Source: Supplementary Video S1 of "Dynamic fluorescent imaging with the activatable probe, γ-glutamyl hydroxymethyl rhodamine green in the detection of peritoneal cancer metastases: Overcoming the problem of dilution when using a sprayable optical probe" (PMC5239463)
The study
The authors put SHIN3-DsRed human ovarian cancer cells into the peritoneal cavity of nude mice, and 14–21 days later remove small bowel, mesentery and any tumour implants in one piece. They spray on gGlu-HMRG, a probe that yields the green fluorescent product HMRG when cut by the enzyme γ-glutamyltranspeptidase, and film the specimen.

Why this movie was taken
It is the unprocessed green-channel series for one of five concentrations (2.5–100 µM) used to mimic dilution. The specimen is ex vivo on a non-fluorescent plate, sprayed with 100 µl. Excitation 450–490 nm, emission 511–551 nm, 50 ms exposure. Green may be HMRG or tissue autofluorescence; the DsRed tumour reference is not shown. Single panel, one image every 30 s from 0 to 30 min; no scale bar or printed clock.

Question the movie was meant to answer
How does green fluorescence behave over time in different parts of the specimen after spraying?

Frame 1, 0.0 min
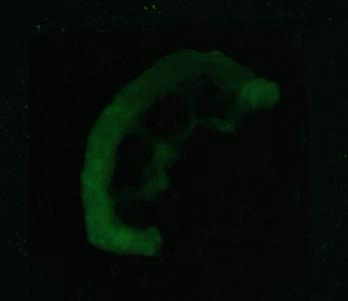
The specimen is a loop of mouse small bowel still joined to its mesentery, the thin sheet that carries vessels, nerves and fat to the gut. SHIN3 ovarian cancer cells shed into the peritoneal cavity typically implant on these surfaces, and they are known to carry abundant γ-glutamyltranspeptidase (PMC6267600) on the outside of their membrane, where it normally starts glutathione breakdown and helps supply cysteine. gGlu-HMRG is nearly dark until this enzyme removes its glutamyl group; the freed HMRG then enters cells and, in earlier work, collects in lysosomes (PMC6267600). The experiment asks where that cleavage outpaces background, and how quickly. Normal gut is not enzyme-free, since its epithelial brush border also carries some, but it faces the lumen, shielded from serosal spray except perhaps at the cut ends.

At this point the tissue shows no sign of the probe and is probably still unsprayed, so what glows is native. The bowel wall is dimly and unevenly bright along its length, probably from autofluorescence such as flavins and gut contents. The thin mesenteric windows are as dark as the plate, while strands and thicker clumps between them glow faintly. Those clumps could be tumour, fat or lymphoid tissue; without DsRed, none can be called cancer yet.

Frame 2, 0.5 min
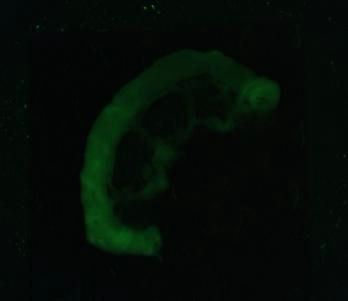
The probe solution has now reached the tissue: within this half minute a faint glow spreads over all the mesenteric windows, the outer bowel margin and especially a pool beside the upper bowel end, while the plate farther away stays dark. A diffuse film that appears at once everywhere on the sheet is best read as the sprayed liquid, with the weak residual fluorescence of uncut probe, rather than as enzyme product. In the sister movies at 20 and 100 µM the same step is far brighter, as expected if the film carries the probe.

There is still no clear focal activation, and the mesenteric clumps are as dim as before or slightly dimmer. Uncut probe must first reach γ-glutamyltranspeptidase, and enough HMRG must then build up in cells, so a lag is plausible; if this is the 2.5 µM series, scarce substrate would slow cleavage further. The mesenteric strands also sit slightly differently and the bowel end shows more relief, probably because the spray wetted and shifted the limp sheet.

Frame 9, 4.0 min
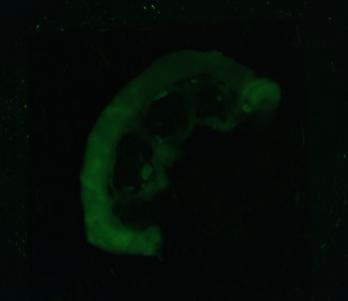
Small patches of the mesentery are now activating the probe: they release HMRG faster than it is lost, and their signal rises above the unlabelled tissue. An oval nodule beside the lower mesenteric window is barely separable at 1 to 1.5 min, distinct by 2 min and already about 70% brighter at 4 min than just after spraying. A thin streak where mesentery joins bowel follows from about 2 min, a small ring-shaped focus at the upper bowel end from about 2 to 2.5 min, and fainter spots along the bowel border, on the clump's upper edge and in a short streak below the nodule from about 2.5 to 3 min. The free strand near the upper bowel end shows no rise yet.

Steady brightening in fixed places fits local γ-glutamyltranspeptidase turning over probe, with product kept in or near the cells, better than autofluorescence or drifting fluid. The bowel wall instead loses almost a tenth of its glow over the same minutes, probably as the sprayed liquid drains and thins, and the body of the large clump stays level, so wetting alone is not enough. The foci are probably SHIN3 implants: in a similar mouse model, gGlu-HMRG lit 97% of the labelled mesenteric foci and few unlabelled ones (PMC5617415). Without DsRed, other enzyme-bearing tissue remains possible. Their staggered appearance may reflect differences in size, enzyme or probe access.

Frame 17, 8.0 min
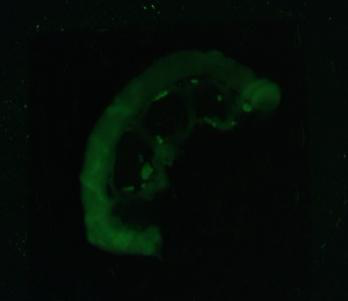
The mesenteric foci keep converting probe, and HMRG is still accumulating in them faster than it escapes. The oval nodule brightens about as much between 4 and 8 min as in its first four minutes, and the bowel-border streak, the spot on the clump's upper edge and the short streak below the nodule gain more than they had before, with no plateau, so neither substrate nor active enzyme seems exhausted. A row of puncta on the free mesenteric strand near the upper bowel end joins in from about 4.5 to 5 min, and a few dim puncta begin to show along the free edge of the large clump by about 6 to 7 min.

The foci stay sharply bounded, which favours product held in or near the cells that make it, probably in lysosomes. The bowel wall remains almost steady and the body of the clump gains only slightly, so contrast grows because the foci gain signal. Activity at the clump's edges and at points along the strand suggests small deposits on enzyme-poor tissue, probably SHIN3 implants, although the elongated streaks could also follow vessels.

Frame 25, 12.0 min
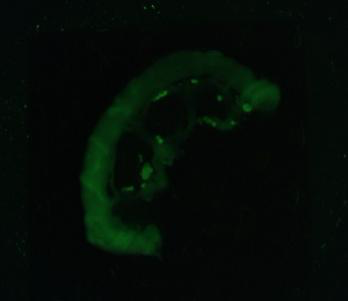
The established foci continue to accumulate HMRG strongly, and they begin to differ in pace. The nodule brightens by about a fifth over these four minutes, roughly three quarters of its gain over the preceding four, and the bowel-border streak slows in the same way. The rounded focus by the upper bowel end, the spot on the clump's edge and the puncta on the free strand rise almost as fast as before or faster. A faint streak just above the nodule and the puncta along the clump's free edge also become clearer.

Production therefore still exceeds loss everywhere, with the margin narrowing first in the deposits that lit up first. A thinning supply of probe near the enzyme, or more HMRG leaking from cells as they fill, could slow the early foci; since late foci keep climbing, the supply has not failed across the whole sheet. The foci do not spread outward, which supports local retention over product diffusing through the surface fluid. The bowel wall stays nearly steady and still matches or exceeds some small deposits in brightness, so its probable autofluorescence would mask weak activation on the serosa, while the dark mesentery reveals it.

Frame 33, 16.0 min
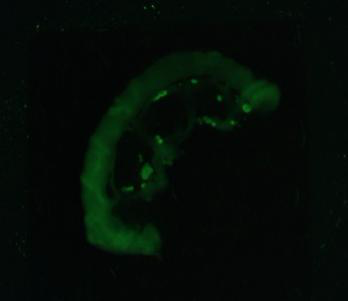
HMRG production still exceeds loss in most foci, although the earliest ones are now slowing clearly. The nodule gains about a tenth over these four minutes, half of what it added in the previous four, and the bowel-border streak slows similarly. The puncta on the free strand brighten by about a quarter and the rounded focus by about a sixth, as fast as before, so the deposits are on separate clocks. Tiny new spots also appear along the bowel border and between the strand and the upper bowel end. Local exhaustion of probe at the busiest deposits, or leakage rising as they fill, would both slow the early foci; thicker tissue or slower probe entry could delay the late ones.

The foci neither fade nor blur into the dark mesentery, so the cells are probably still holding most of their product. The rounded focus has looked slightly brighter at its rim than in its middle since it first appeared, and does so still. Probe that reaches mainly the outer cells of a small implant could produce this, but so could the nodule's shape. The bowel wall's total signal stays level. The outer flank of the bowel, however, is drawing in toward the mesentery, by now about a sixth of the bowel's width since spraying, so the tissue is drying or its muscle shortening.

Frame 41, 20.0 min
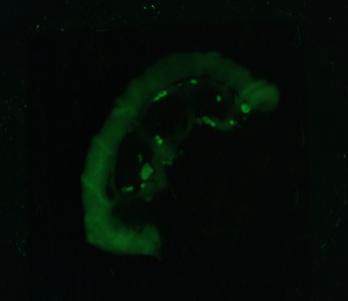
The foci are splitting into those that have nearly levelled and those still filling with HMRG. The nodule and the small spots along the bowel border gain only a few percent between 16 and 20 min, whereas the rounded focus, the spot on the clump's edge and the outer strand punctum still brighten by about 12 to 20%. Several tiny specks beside the clump and below the rounded focus also become clearer. Borders stay sharp and nothing fades, which argues against rapid washout. Continued rise at some sites shows that usable probe still reaches active enzyme there 20 min after spraying. The dim middle of the rounded focus fills in over this interval, as late entry of probe into its core or a tilt of the moving focus would produce.

The bowel itself makes its largest movement so far. Its outer flank draws in by a further seventh of the bowel's width, fastest between 16 and 18 min, its outline breaks into folds, and the upper bowel end and rounded focus creep inward while the lower nodule stays almost in place. The wall looks slightly brighter where it bunches, but its total signal does not rise, so shrinkage is concentrating its native glow rather than new HMRG. Drying and sustained smooth-muscle contraction are both possible causes.

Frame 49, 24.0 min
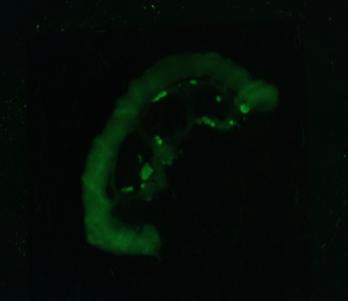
HMRG still rises at the slowest deposits while the early ones hold. The nodule and the small spots along the bowel border no longer change beyond the variation between neighbouring frames, and the bowel-border streak and the spot on the clump's edge gain only about 2 to 3%. The rounded focus and the strand puncta still brighten by roughly 4 to 9%, so some cells continue to receive and cut probe. Where the signal is flat, borders remain sharp, which fits lysosomal trapping reported elsewhere (PMC6267600). Storage alone may not explain it, however: SHIN3 tumours rinsed free of probe lost HMRG signal in other work (PMC5503628), so slow cleavage may be replacing leaked product here.

The bowel keeps shrinking: its flank draws further inward, the folds on its outer edge deepen, and the upper end and rounded focus creep toward the mesentery. The wall's average brightness edges up as its visible area falls, with the total unchanged, so there is no sign of late activation in it. Drying and sustained muscle tone could both cause the shrinkage.

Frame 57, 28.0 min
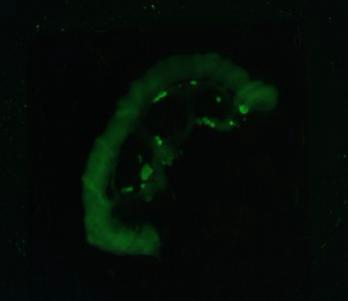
The early foci hold their HMRG while the last ones approach their limit. The nodule and the spots along the bowel border stay flat and sharp, as they have since about 20 min; the rounded focus and the strand puncta still gain about 5 to 7%, and the bowel-border streak edges up. The faint streak above the nodule instead dims slightly after 24 min, either because it leaks more than it makes or because the sheet has shifted. The thin windows have also lost most of the glow they gained at spraying, so the liquid film has probably thinned or dried, which would leave little substrate for further cleavage. The upper part of the clump has crept up slowly since about 6 min and carries small puncta on its free edge, so it probably contains some active tissue. Enzyme-rich deposits, probably SHIN3 implants, remain distinct from bowel with no detectable activation.

The bowel continues to shrink inward, its folds persisting, while the lower nodule hardly moves. This slow, one-way drawing-in fits drying and tightening of the tissue or a sustained contraction better than rhythmic peristalsis.

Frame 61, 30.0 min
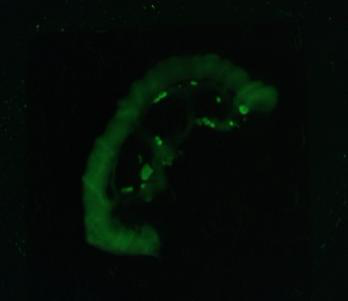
The system changes little over the last two minutes. The nodule, the bowel-border streak, the spot on the clump's edge and the rounded focus keep their HMRG signal within frame-to-frame variation, and the strand puncta may still be edging up by about 2%. The upper bowel end has stopped creeping inward, although the bowel's flank and top edge still draw in slightly. The bowel wall's total signal shows no late rise.

Over the whole half hour, each active deposit filled on its own schedule: the nodule was nearly level by about 16 to 20 min, while the rounded focus and strand puncta reached only about half to two thirds of their gain by 12 to 16 min and kept rising until about 26 to 28 min. Storage in cells, probably in lysosomes, together with a thinning film of probe explains the final levelling, although continued cleavage balancing leakage or bleaching remains possible. The final brightness therefore need not rank the foci by enzyme content, since probe access, thickness and retention also shape it. SHIN3 implants remain the likeliest source, but confirming that needs the DsRed image.

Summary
Γ-Glutamyltranspeptidase on cell surfaces cuts the glutamyl group from gGlu-HMRG, and the freed HMRG builds up wherever cleavage outpaces loss. The first image is probably unsprayed tissue with native glow only; by 0.5 min a faint film of probe covers the specimen. The oval mesenteric nodule becomes distinct by 2 min, the streak at the bowel border and the rounded focus at the upper bowel end follow at about 2 to 2.5 min, smaller spots by about 3 min, and the puncta on the free strand from about 4.5 to 5 min. The deposits then fill at different speeds. The nodule has four fifths of its gain by 12 min and levels by about 20 min; the rounded focus and strand puncta have only about half by 12 min and rise until about 26 to 28 min. Borders stay sharp throughout. The bowel wall loses almost a tenth of its signal in the first 4 min, then keeps a constant total while it shrinks and folds. The large clump brightens slowly and carries edge puncta. The active cells probably store HMRG, in lysosomes according to other work (PMC6267600), although continued cleavage could be balancing leakage or bleaching. The foci are probably SHIN3 implants.

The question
Largely answered for this specimen. The movie shows three behaviours: discrete mesenteric foci rise within minutes and level off between about 16 and 28 min, each at its own time; the large clump gains a little, slowly; and the bowel wall shows a brief dose of spray glow, then no net gain. The 0 and 0.5 min frames show baseline and spraying, 4 to 12 min the onset and main rise, and 16 to 28 min the split between early and late foci. Similar ex vivo SHIN3 tumours rose over the first minutes and then stayed level, while small bowel did not rise significantly (PMC5617415). The movie cannot show that the foci are cancer, because DsRed is absent, nor prove that the bowel glow is autofluorescence, which could also hide weak serosal activation. The file order makes this the 2.5 µM series, and its small spray step and weaker foci than at 20 and 100 µM agree, but one specimen per dose cannot separate dose from differences between tumours.

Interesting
1. The foci lie along the mesenteric border and strands, with none evident on the outer bowel wall. Cancer cells may favour milky-spot-like lymphoid niches in fat, as they do in omentum (PMC4875158), but bowel glow may mask serosal deposits. The pattern is clear here, its cause uncertain. Test: DsRed imaging with vessel and immune-cell staining.

2. Foci on one sheet, sprayed together, fill on different schedules: the nodule reaches half its gain by about 6.5 min, the strand puncta and rounded focus only by about 11 to 12 min. Uniform depletion of probe would stop them together, so local access, thickness or enzyme level probably sets the pace; confidence is moderate. Test: respray at 20 min with probe or buffer alone, with a γ-glutamyltranspeptidase inhibitor in a parallel specimen. A renewed rise in levelled foci only with uninhibited probe would indicate local substrate limitation.

3. The bowel's flank draws inward by about 40% of the bowel's width, fastest between 16 and 18 min, when its outer edge starts to fold. The wall's average brightness rises by about 12% from 4 to 30 min as its visible area falls by about 12%, leaving the total constant, so a mean-intensity reading alone could mistake shrinkage for activation. Drying or sustained muscle contraction could drive it. Test: compare humidified specimens with and without a smooth-muscle relaxant.

